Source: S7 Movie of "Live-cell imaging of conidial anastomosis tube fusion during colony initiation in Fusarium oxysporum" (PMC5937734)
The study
The authors germinate microconidia (small asexual spores) of the plant-pathogenic fungus Fusarium oxysporum in liquid medium in glass-bottomed slide chambers and film the young germlings. Spores can produce germ tubes, and also conidial anastomosis tubes (CATs), thinner protrusions through which germlings can connect. The study looks for culture conditions that favour CATs and describes their behaviour by live-cell imaging.

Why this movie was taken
It is one of a set of time courses used to describe how CATs behave between cells at different starting distances; here two germlings touch each other at the start. The strain is presumably wild type 4287 (used unless otherwise specified), in 1% potato dextrose broth with 25 mM NaNO3, at room temperature. It is a single-panel, greyscale transmitted-light movie (brightfield or DIC; the caption does not say which) with no fluorescent marker. One image every 30 s over 170 min; the printed clock is in minutes. Time since inoculation is not stated. Scale bar 10 µm.

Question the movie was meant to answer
What do two germlings that are already in contact do over the next few hours, and when?

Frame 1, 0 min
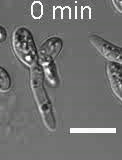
Two *Fusarium oxysporum* germlings are already touching while each is still living mainly on its spore's reserves. A microconidium swells, establishes a polarity site and drives secretory vesicles along its cytoskeleton to one growing tip, which adds membrane and wall to make a germ tube. The larger germling has done this: its rounded spore, packed with granules that are probably lipid droplets and small vacuoles, opens through a slight neck into a germ tube about 14 µm long and nearly 3 µm wide. The tube's contents are smoother, with a few dark inclusions, perhaps vacuoles. Its smaller partner has a spore pressed near that neck and a short, strongly refractile outgrowth alongside the tube, partly out of focus, so its identity is uncertain.

Germlings can also send out thinner CATs. In *Neurospora*, these home toward one another by alternating chemical signalling, then adhere, dissolve the walls between them and merge membranes, sharing cytoplasm and organelles. Here the experiment asks whether cells that need no long-range search still make a CAT, and when.

I see no clear CAT or open bridge yet; contact alone does not show fusion. Other cells nearby, including a granular, tapered pair in contact, are potential additional partners.

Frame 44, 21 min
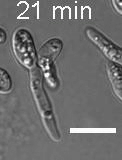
The larger germling is still investing in its own germ tube, despite already touching a partner. Between 2 and 3 minutes the tube shifts abruptly within one half-minute step as the focus also changes, which is repositioning rather than growth. After that its tip advances steadily by about 1.5 µm, close to 0.09 µm per minute, while the tube keeps its width and direction. Vesicle delivery therefore probably remains focused at that apex, with no turn back toward the partner. The dark inclusion farther down the tube moves mostly in the early shift and then gains only about 0.3 µm, so it lags well behind the tip and is not simply carried along by the growing end.

Inside the larger spore, the granules rearrange around rounder bodies, probably vacuoles or lipid droplets as reserves are mobilised. The smaller germling does not elongate measurably, but its refractile granules now cluster where its spore meets the short outgrowth, leaving the spore's middle clearer. That could be redistribution toward a future growth or fusion site, though focus may contribute.

I see no new CAT or material crossing between the cells, so contact has not yet produced visible fusion. The neighbouring tapered cell's free end shifts outward, through growth or pivoting.

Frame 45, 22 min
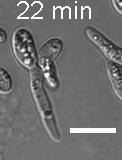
Over this half minute, the germlings keep their shape and contact while organelles shift slightly inside them. At the earlier rate the germ tube would add only about 0.05 µm, too little to resolve here, so its seemingly stationary tip does not mean growth has stopped. The dark inclusion farther down the tube also holds its place, while small particles nearer the neck shift subtly.

The larger spore's big round bodies largely keep their arrangement, so reserves are being reorganised over many minutes rather than streaming through the neck. In the smaller partner, granules rearrange locally at the top of the outgrowth but do not pass into the clear spore. The sharp, rounded boundary there could be a septum, or the outgrowth could be a separate cell lying against the spore; this weakens my earlier idea that granules had moved there from the spore.

No CAT or cytoplasmic exchange is visible yet.

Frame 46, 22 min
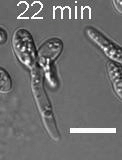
The germlings have probably done almost nothing new in this half minute. Refractile granules seem to appear in the germ tube below the neck and in the smaller spore, while the granules of the outgrowth seem to join into a forked streak. The untouched neighbours change contrast at the same moment, so a focus shift, rather than synchronized organelle movement, best explains this.

The new plane does show more of how the cells are organized. The germ tube carries small refractile bodies, probably lipid droplets or small vacuoles, so its cytoplasm is less uniform than I first described. The smaller spore keeps granules at its far end around a smooth region, which may be a large vacuole. My 21-minute idea of granules gathering toward a future fusion site is now weaker still, since focus alone can rearrange them this much.

The tube tip shows no resolvable advance, as expected over 30 s. The outgrowth still lies close beside the neck, but I see no CAT, opened wall or transfer between cells.

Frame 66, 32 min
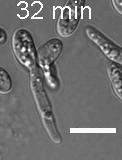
The larger germling keeps extending its own germ tube, only slightly more slowly. Its tip gains about 0.6 to 0.7 µm in ten minutes, near 0.07 µm per minute against 0.09 before. The apex looks blunter, perhaps because vesicle delivery is spreading over a wider dome, although focus affects this outline. The dark inclusion gains no more than about 0.15 µm, so it again falls behind the apex and the clear zone in front of it lengthens.

The smaller partner is reorganizing inside without elongating. The streak of granules at its spore's base progressively breaks up, while its far-end granules gather around one dark-centred body, probably a vacuole or lipid droplet. The once sharp lower edge of its smooth region also fades, making a septum there less certain; a reshaping vacuole could explain it, with focus contributing.

A third, granular cell drifts in from about 26 minutes, comes very close to or touches the smaller spore and then the larger one, swings, and ends just off the smaller spore's free end. Its rapid movement as a whole cell is passive transport, not growth, and these brief encounters produce no lasting adhesion. The original pair stays in place, still without a visible CAT or cytoplasmic exchange.

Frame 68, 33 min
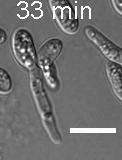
The original germlings stay together without detectable tip growth or fusion, while a loose cell again fails to stick to the pair. The granular drifting cell returns to abut the smaller spore's free end, then swings clear within about half a minute. That speed fits passive drift, and so brief a contact probably leaves too little time for strong adhesion.

The smaller spore's granules now look like separate round bodies where it meets the outgrowth, probably lipid droplets or small vacuoles. They span the junction with no clear cross-wall, and the cell outline narrows continuously into the outgrowth. This favours the outgrowth being that spore's own short germ tube, making my separate-cell alternative less likely.

In the larger germling, the spore's main refractile bodies keep their arrangement despite a passing focus change, so its reserves have not streamed out. Dark bodies become clearer in the upper germ tube; they could be small vacuoles shifting or simply entering focus.

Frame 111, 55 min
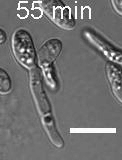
The larger germling still puts its growth into its germ tube, but more slowly: the apex gains about 1 µm in 22 minutes, about half its starting rate. The tip stays smooth and rounded and bends slightly away from the partner, so polarity has not been redirected toward the contact.

Farther back, the dark inclusion moves tipward by a similar distance while rounding and enlarging until it nearly spans the tube. It is probably a vacuole swelling or merging with smaller ones, which would fill volume cheaply as the tube lengthens. A refractile line now crosses the tube just behind it. This could be a young septum, but the vacuole's edge would look similar.

In the smaller germling, granules at the spore's base gather at the neck as the smooth region reaches down to them, perhaps an expanding vacuole displacing cytoplasm. Its outgrowth has not lengthened. I still see no CAT or cytoplasmic exchange.

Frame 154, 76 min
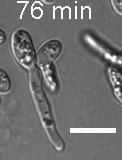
The larger germling keeps extending its germ tube at a slow pace: its apex gains about 0.7 µm in 21 minutes, close to the rate over the previous interval. Vesicle delivery probably stays at that tip but at low intensity, and it is not redirected toward the partner. The large dark inclusion moves tipward by a similar distance, so it keeps pace with the apex. The pale line behind it dims and follows it tipward instead of holding one place on the tube, as a septum would, so it is more likely the vacuole's edge than the young septum I suggested. Small dark bodies become distinct along the tube, one just behind the inclusion. They are probably small vacuoles that could later merge with it, though I see no merger.

The smaller germling's outgrowth shifts slightly, but its spore moves too, so net growth is uncertain. Its smooth region looks more granular, through a dividing vacuole or a change of focus.

The tapered neighbour blurs progressively, probably tilting out of the focal plane. After 76 minutes, the original pair still shows no visible CAT or cytoplasmic exchange.

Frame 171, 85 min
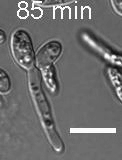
The larger germling now appears to be building up its vacuole system while its tip creeps on. In the upper germ tube, the faint dark streaks seen at 76 minutes already look like separate bodies by about 79 minutes, blur briefly, and end as a distinct round body with smaller ones beside and below it. Small vacuoles have probably swollen or merged there, though slight focus changes could also sharpen them. Farther down, the large inclusion becomes rounder and darker, and the small body behind it stays separate, so the merger I suggested has not happened.

The apex gains only about 0.3 µm, close to the limit of measurement but compatible with the recent slow rate, and still grows away from the partner.

The smaller germling slides slowly as a whole: its spore's far end draws back by about 0.4 µm while its outgrowth's tip moves forward by about the same amount, so this is movement along the partner, not growth. Dark rounded bodies become clearer around its far end and side, while the region next to the larger cell stays smooth, probably vacuole remodelling too. The pair remains in contact with no visible CAT, opened wall or cytoplasmic transfer.

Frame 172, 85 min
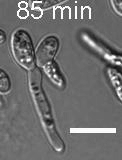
The smaller germling has been turned about its point of contact with the larger one, not regrown into a new shape. Within one 30-second step its spore tilts upright by about 15 to 20 degrees and its outgrowth swings the same way, carrying the tip about 2 µm off the germ tube. That is far faster than any growth here, and the outgrowth does not lengthen. Passive jostling of a loosely held cell, by Brownian motion or a push from the medium, could do this, as could release of strain built up while it slid along its partner; the movie does not separate these. The larger germling stays put, perhaps stuck to the glass.

This works as an accidental tug test. The spore's base stays against the larger germling's neck and acts as the hinge, suggesting local adhesion there, while the outgrowth comes away freely and so was not fused to the tube. Spore and outgrowth turn together, supporting a single germling. A small hidden connection at the hinge cannot be excluded, but I see no CAT or cytoplasmic exchange.

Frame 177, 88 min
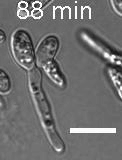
The smaller germling has settled into its new pose and stays there for the whole interval, neither springing back nor swinging further. Its spore base still rests at the larger germling's neck and its outgrowth remains free of the tube. Meanwhile a loose cell at the field's edge keeps shifting and turning by several micrometres, so the pair's stillness fits local adhesion, to each other or to the glass. It does not show that their cytoplasms are joined.

Change is confined to small organelle movements. In the larger germling's tube, the big inclusion looks rounder and sharper, while the small dark bodies behind it and in the upper tube jostle but stay separate. They are probably small vacuoles, with slight focus changes contributing. Granules in the tapered neighbour also rearrange within a nearly fixed outline.

The tube tip shows no measurable advance, as expected for under three minutes of slow growth. I see no CAT or transfer between the cells.

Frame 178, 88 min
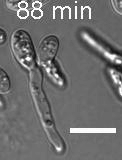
The germlings have probably done little new in this half minute. Their contents seem to change abruptly, but the untouched neighbours change contrast too, so a focus shift explains most of it. The larger germling's tip has not measurably advanced, and the outgrowth keeps its length and stays clear of the tube.

In this plane the smaller spore shows several separate granules and rounded bodies where it had looked smooth, so that region is probably not one large vacuole. The dark bodies in the upper germ tube fade, and the big inclusion becomes a dark rim around a paler centre, which fits a round vacuole. Since focus alone can do this, the vacuole build-up I described at 85 minutes is less certain.

The gap between the two spores looks wider, through focus or a slight roll of the smaller one, yet its base still meets the larger germling's neck. Refractile material lies at that contact, but I see no definite CAT, opened wall or passage of contents.

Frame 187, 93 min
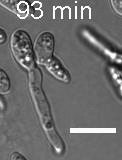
The smaller germling has pivoted again while staying attached to its partner. It holds still for most of the interval, then in roughly the last half-minute its spore swings about 10 degrees toward the larger spore and its outgrowth swings outward by a similar angle. This is too fast for growth and fits passive jostling of a hinged cell. Holding still for minutes and then turning in one step suggests a weakly sticky hinge rather than a free one. Its base holds against the larger germling's neck a second time, strengthening the case for adhesion there.

The outgrowth has tipped into focus as a smooth, round-ended process filled with separate droplet-like granules, and has not clearly lengthened. At the hinge, the smaller spore's base now narrows to a short, pale-edged projection meeting the neck. This could be a very short CAT or simply the spore's own wall seen from a new angle; I see no open channel or contents crossing.

In the larger germling, the big inclusion, probably a vacuole, gradually moves about 0.5 µm tipward while the apex barely advances, so here transport within the tube outpaces growth.

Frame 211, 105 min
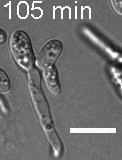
The smaller germling is rocking to and fro on a flexible attachment to its partner. After several quiet minutes, it pivots about 10 degrees further toward the larger spore at about 98 minutes, then swings back from 100 minutes and well past its earlier position by 103 to 105, reversing through roughly 30 to 40 degrees. Spore and outgrowth turn as a unit, and neither lengthens clearly, so passive jostling remains likelier than growth.

Its base never leaves the larger germling's neck through these reversals, which makes adhesion there quite convincing. The pale-edged projection at the hinge turns with the smaller germling, so it probably belongs to that cell: an adhesive patch of wall, or a very short CAT or peg. Free pivoting argues against a broad, rigid fusion, but a narrow bridge is not excluded; I see no open channel or contents crossing.

The larger germling's tube gains roughly 0.5 µm, mostly after 99 minutes, and its tip brightens as it grows out of the focal plane, so tip growth continues slowly despite the attached partner. A neighbour's germ tube entering beside the pair extends about twice as fast, near 0.09 µm per minute, so conditions here still allow faster growth.

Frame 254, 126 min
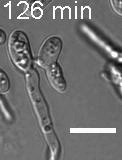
The two germlings now appear to be joined by a very short, thin CAT or peg, the best evidence so far of a specialised connection. Until about 112 minutes the smaller germling tilts toward the tube and presses in, and the larger spore shifts about 0.3 µm in the same direction. From then on the smaller spore's base backs away steadily while the larger spore holds still, and a narrow gap is already visible by about 116 to 118 minutes. Only at 120 to 124 minutes does the smaller cell swing back, and by 126 its base has retreated about 0.8 µm, the gap spanned by a narrow, pale process. The wall patch I considered at 105 minutes is therefore less likely. Because the retreat starts before the swing and is gradual, growth of the process is a likelier cause than the swing alone, though stretching may add to it.

A refractile granule lingers in the smaller spore near this process, moving off and back within about a micrometre, so it shows no clear movement into it. A bright body appears abruptly in the larger germling's neck at about 123 minutes, but its route is unseen and it could have come from that cell's own spore. Fusion remains unproven.

The larger germling's tube reaches the field's edge; the partner's outgrowth does not clearly lengthen. From about 116 minutes, a neighbour lying against the tapered cell pushes out a blunt new process, so polarized outgrowth is starting elsewhere at the same time.

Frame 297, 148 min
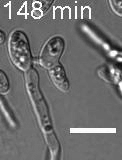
The germlings now probably share a real CAT, because the link between them lengthens gradually and takes the shape of a tube. It grows by a further 0.4 to 0.5 µm, from roughly 1.4 to 1.9 µm, at about 0.03 µm per minute until about 140 minutes, and then stays constant. Its two parallel edges lie roughly 1 µm apart, much narrower than the germ tube. The smaller germling is carried outward with almost no rotation after about 130 minutes, so its rocking has ended. CAT extension between already adhered cells would explain this steady separation, though passive stretching could contribute. The link meets the larger spore's flank just above the neck, rather than the neck itself as I wrote.

In the smaller spore, a granule beside the CAT moves away toward the outgrowth, so again nothing is drawn into the connection. Dark bodies at its far end consolidate into one larger, bright-rimmed body, probably merging vacuoles. The bright body in the larger germling's neck fades without visibly crossing. The germ tube's main inclusion stays put while small vacuole-like bodies gather behind it. The neighbour's blunt process also lengthens and then slows. Fusion and cytoplasmic exchange remain unproven.

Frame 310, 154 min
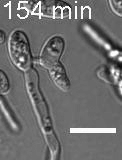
The CAT-like link between the germlings has stopped lengthening and now holds steady: over six minutes it stays just under 2 µm long and about 1 µm wide. A large loose cell drifts close to the smaller spore and moves off without sticking, yet the pair shows none of its earlier rocking. The link may have stiffened as its wall matured, although adhesion to the glass or weaker jostling could also explain the stillness.

Inside the cells, organelles are remodelled locally. In the smaller spore, the large dark-centred body becomes irregular and lobed, so the consolidation I described at 148 minutes was not stable; it is probably a vacuole changing shape. A granule near the spore's base fades within about two minutes without entering the CAT, and the outgrowth's distinct droplets become mottled, through rearrangement or depth changes. In the larger germling's upper tube, small dark bodies line up in a short row, while its main inclusion stays put.

The bright granule near the CAT in the larger spore does not cross either, so an open channel remains unproven.

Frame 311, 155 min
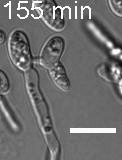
The joined germlings hold still while loose cells around them are still jostled, which makes weaker jostling, the alternative I offered at 154 minutes, less likely. Within about half a minute a granular cell beyond the smaller spore swings round until its end lies roughly 1 µm away, and an out-of-focus neighbour shifts by a little under 1 µm. Neither moves at a speed that growth could explain. The CAT-like link keeps its length, width and angle, so the pair is probably held more firmly than when it rocked, by a stiffer CAT wall or by adhesion to the glass. The passing cell does not touch or push the pair, so this is only a mild test.

Inside, the larger germling's upper tube shows its row of dark bodies, probably small vacuoles, as more clearly separate. The smaller spore's lobed body changes only slightly, and focus could account for both. The bright granule beside the CAT stays in the larger spore, so cytoplasmic exchange remains unproven.

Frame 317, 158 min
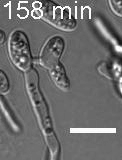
The larger germling is now redistributing the small vacuole-like bodies in its germ tube, while the CAT-like link to its partner stays static. The row in the upper tube loosens: its uppermost body stays put, and the lowest becomes darker and more compact as it creeps about 0.7 µm tipward over three minutes. It has probably been carried along the cytoskeleton in short steps, or has absorbed a neighbour, since the bodies between them fade. The main inclusion also shifts slightly tipward, so this traffic heads away from the link.

In the smaller spore, the lobed body contracts to a dark core among granules, which fits a vacuole still changing shape. Its outgrowth shows distinct droplets again, so their mottling at 154 minutes was probably a depth effect.

Loose neighbours swing and drift by over 1 µm, yet the pair stays still, again suggesting firm anchorage. The bright granule beside the link does not cross, so fusion remains unproven.

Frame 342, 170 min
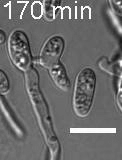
The CAT-like link now passes a stronger mechanical test than at 155 minutes. A large loose spore comes to touch or nearly touch the smaller spore's free end at about 161 minutes, passes alongside it, swings through a wide angle, and rests one end against the outgrowth at 166 before drifting away unattached. The pair does not pivot, and the link stays just under 2 µm long, so it is probably held by a stiffened CAT, adhesion to the glass, or both.

Inside the larger germling's tube, the main inclusion, probably a vacuole, moves about 2 µm tipward, steadily from 158 to 168 minutes and several times faster than tip growth was when last measurable. Transport is therefore still directed toward growth, away from the link. The small bodies behind it give way to one compact body, perhaps by merging, while those in the upper tube remain as a loose cluster. The smaller spore's dark core also disperses among granules.

At the movie's end, the touching germlings have probably formed a short CAT. No granule enters it and its interior stays uniformly clear. In this study's recording of a completed CAT fusion, granules and vacuole-like bodies do appear in the bridge, so their absence here leaves fusion unproven rather than disproved.

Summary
Each germling builds wall and membrane at polarized tips, drawing at least partly on spore reserves. The larger one invests in its germ tube throughout. Apart from an early shift of the whole tube, its tip grows at about 0.09 µm per minute at first and slows to roughly half that by 40 to 90 min, then curves out of focus and leaves the field at around 120 min. It never turns toward its partner. A large inclusion, probably a vacuole, follows the tip, while smaller ones regroup behind it. The smaller germling's short outgrowth shows no convincing elongation, since tilting changes its apparent length. A neighbour's germ tube grows at a steady 0.09 µm per minute from 85 min on, and another neighbour puts out a blunt new process from about 116 min, so growth has not stopped around the pair.

The partners touch from the start. Between 85 and 124 min the smaller cell repeatedly pivots in sudden steps, probably by passive jostling, but its base stays attached, which suggests adhesion. From about 112 min its base backs away gradually and a narrow process spans the gap. The process reaches nearly 2 µm by about 140 min and then holds steady, and the pair no longer rocks after about 130 min. A short CAT growing between adhered cells, later stiffened or anchored, explains this sequence best.

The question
The movie answers partly. Touching germlings stay together and probably become linked by a very short, thin CAT. A pale-edged projection first appears at the contact at 93 min. A gap opens at 116 to 118 min, a distinct process is visible by 126 min, lengthens until about 140 min and persists to 170 min. The frames at 88, 126 and 170 min show the change best. Contact therefore does not bring an immediate visible connection, although the attachment point was partly hidden earlier, so the true start could precede 112 min. Which cell made the link is uncertain, and stretching could account for some of its length. No granule enters the link in its last 30 min, unlike the completed fusion in this study's companion recording. Wall opening, membrane merger and cytoplasmic exchange are not shown, so fusion and its timing remain unanswered.

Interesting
1. The larger germling keeps its germ tube growing while the link forms beside its spore. If that cell contributes to the link, it would be running two growth sites at once, or else its partner alone builds it. Its tube had already slowed well below the neighbour's rate before the link was visible, which could mean resources were diverted, but one pair cannot show that. Labelled polarisome or exocyst proteins in differently marked partners would tell.

2. The attachment behaves first as a hinge and later as a firm strut, and the change comes as the link lengthens. This could reflect CAT wall maturation, but adhesion to the glass is a strong alternative, because germlings in this study's other recordings resist drops of water. Weaker jostling is unlikely, since loose cells keep moving to the end. Confidence is moderate. Optical tweezers, with wall dyes and non-stick glass, could separate these causes.

3. The tube's main inclusion moves 6 to 7 µm tipward overall, at times lagging the apex or keeping pace, and finally covering about 2 µm in ten minutes. A vacuole could fill the lengthening tube cheaply while being moved along the cytoskeleton. The movement is clear, but its identity is only probable. A vacuole dye such as CMAC, plus actin or microtubule inhibitors, would test this.

